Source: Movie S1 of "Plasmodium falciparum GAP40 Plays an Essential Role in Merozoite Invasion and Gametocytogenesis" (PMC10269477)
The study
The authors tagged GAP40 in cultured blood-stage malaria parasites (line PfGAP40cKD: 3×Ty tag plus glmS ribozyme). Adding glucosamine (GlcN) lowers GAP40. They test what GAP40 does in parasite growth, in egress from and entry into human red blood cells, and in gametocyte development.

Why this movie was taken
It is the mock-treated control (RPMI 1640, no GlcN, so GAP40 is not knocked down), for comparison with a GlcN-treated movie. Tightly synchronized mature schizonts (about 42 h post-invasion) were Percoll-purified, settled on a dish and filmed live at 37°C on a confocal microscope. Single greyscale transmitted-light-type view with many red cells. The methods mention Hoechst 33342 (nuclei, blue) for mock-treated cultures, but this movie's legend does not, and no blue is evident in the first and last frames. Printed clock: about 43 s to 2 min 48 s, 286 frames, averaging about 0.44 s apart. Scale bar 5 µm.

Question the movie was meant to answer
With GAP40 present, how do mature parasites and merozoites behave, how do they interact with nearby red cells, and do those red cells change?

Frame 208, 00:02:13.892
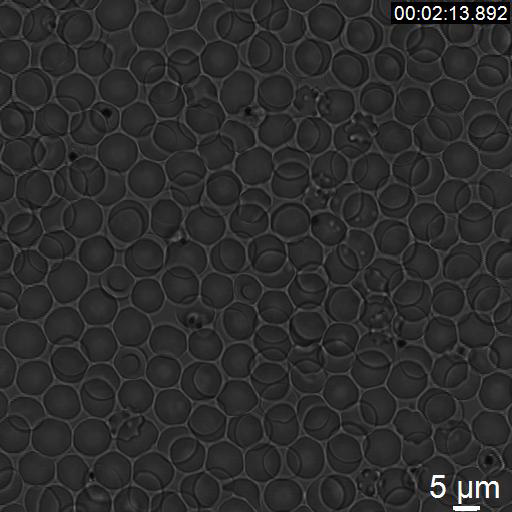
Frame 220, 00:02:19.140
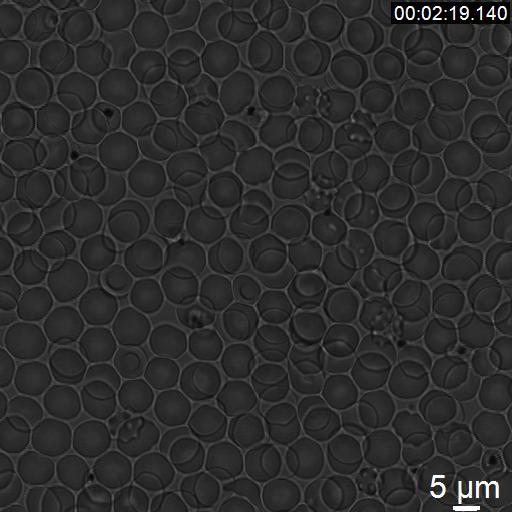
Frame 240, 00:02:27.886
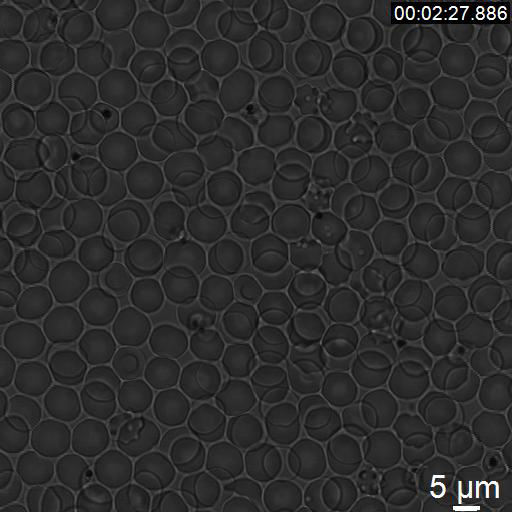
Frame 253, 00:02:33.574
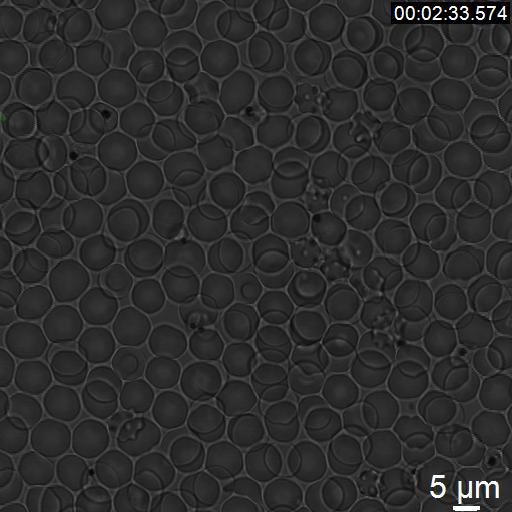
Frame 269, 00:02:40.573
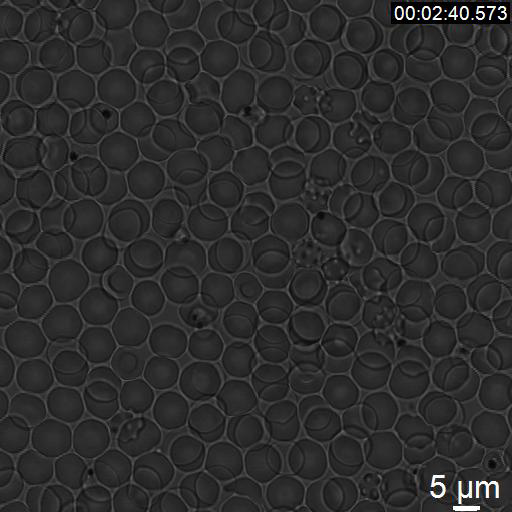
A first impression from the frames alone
Crenation starts at one granule-lined edge and then spreads over the whole cell. Seen: from about 2:16 the upper side of this cell flattens and becomes notched beside granules while the rest of the rim stays smooth. Only about 15 s later (from about 2:31) does scalloping reach most of the border, and spots then cover the face. Established: echinocytosis linked to invasion or rhoptry discharge is usually described as a whole-cell change. Inference: the edge may mark the discharge or entry site, with a signal (calcium, potassium/water loss or a membrane lipid change) spreading from it. Alternatively, the first notch is a separate mechanical deformation, or the cell is tilting.

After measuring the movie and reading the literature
Invaded red cell crinkles one side first
In one of two red blood cells seen to crinkle after malaria parasites reached them, the crinkling began along the edge the parasites came from and showed elsewhere 10 to 20 seconds later, but in the other it began on the opposite side, so the entry point need not be the trigger.

The one-sided start is real in the cell described, but it is one of only two crenating cells followed, and the second argues against the entry site as its cause. No test of mechanism can be run on this movie.

A schizont above the two cells releases merozoites early on. Granules reach the upper-right edge of cell A at about frame 69 and lie within its outline by frame 80. Cell B is sharply creased at frames 64–74.

In A, marks inside the upper rim at frames 214–216 become plain notches by 230–234 while the other edges stay smooth to about 247. Spot-like texture near the rim rises in the upper sectors at frames 216–230, in the right sector at 254 and in the lower left at 266; three sectors never pass. Scalloping of the whole border is therefore seen by eye, not measured. Projected area falls from frame 215 to roughly half.

Several measurements went the other way. Contour roughness did not resolve the onset and was as high in a quiet neighbour, though it also missed B when B was plainly crenated. A's smooth right edge recedes as much as its notched top. Overlapping rims trip some sectors early. The still bottom edge and the final spiculated form speak against tilt.

B also starts unevenly, but mainly at its lower and side sectors (frames 210–241), with the top last (254–259), although its parasites came from above. Overlap hides part of its upper right. A's delay of about a minute after entry also weakens a simple local signal. Packing may choose the arc instead: a touching neighbour drifts as A's top recedes. Two cells cannot decide. One transmitted-light plane cannot tell spicule tips from merozoites.

The paper's legend names echinocytosis, and Fig. 3G pictures this cell with its notched edge and then crenated; the passages read do not comment on the one-sided start. The panel times look like playback seconds. The nearest work, PMC8206130, already describes graded onset from undulations to spicules and proposes rhoptry material entering the membrane; PMC4344246 finds calcium signals mostly confined to the entry site. What is left as new is small: where on the rim crenation first shows, in two cells that disagree about the entry side. Many uncrowded invaded cells, imaged in three dimensions with labelled merozoites and a calcium or membrane dye, would settle it.

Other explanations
1. Packing, contact or adhesion decides which arc crenates first (about 40%). FOR: onset sides differ between A and B; C1, touching A's upper left, drifts 3 px (f205–230) as A's top recedes. AGAINST: other packed neighbours stay smooth. Cause and effect of the drift are open; untested.
2. Signal or lipid spreading from the entry site (about 15%). FOR: A. AGAINST: B and the one-minute lag.
3. Tilt or focus (about 10%). FOR: single plane; the right edge recedes too. AGAINST: the bottom edge stays at 270.4–270.7; C1 and C3 show no sector change relative to baseline; A ends spiculated.
4. First notches are merozoites or a local dent, followed by a sudden whole-cell change (about 30%, overlapping the others). FOR: a faint granule at the upper rim, f206–214. AGAINST: notches run without a break into the crenated rim.
5. Overlap or segmentation error (under 5% for the visible notching). Overlap does distort some sectors, but the change is plain by eye and in the paper's own figure.

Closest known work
Nearest: PMC8206130 (opened), lattice light-sheet imaging of P. falciparum invasion. Same: graded passage from first undulations (echinocyte I) to full spiculation (echinocyte III), and a proposed local source, rhoptry-bulb material entering the membrane, with "localized disruption to the host membrane bilayer" under inhibitors. Left as new: only the position on the rim where undulations first show, in 2 cells.
PMC4344246 (opened): onset 31–38 s after internalisation on average; calcium signal mostly confined to the entry site; no rim map in passages read.
PMC3515438 (opened): onset 30–70 s after internalisation; here about 60–70 s from entry.
PMC6750612, PMC8184214, PMC7644091, PMC10393984, PMC9192966, all opened: echinocytosis tied to rhoptry discharge, osmotic change or outer-leaflet expansion; no rim map in passages read. PMC6148197 and PMC6033891 (opened): no matching text. Searches for one-sided or spreading crenation gave no title on it. The 2009 Gilson and Crabb paper did not come up and was not read.

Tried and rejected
Contour roughness: did not resolve A's onset, reached a similar level in quiet cell C1, and missed fully crenated B. In-rim band texture: dominated by overlapping rims from the start. The spot measure that replaced them was chosen after those failed, so it is not an independent test; it also flags C2's contact with A, C3 once, and several A and B sectors early. No front speed is quoted. Tilt tested by following opposite edges. Movie S2 viewed in three regions only.

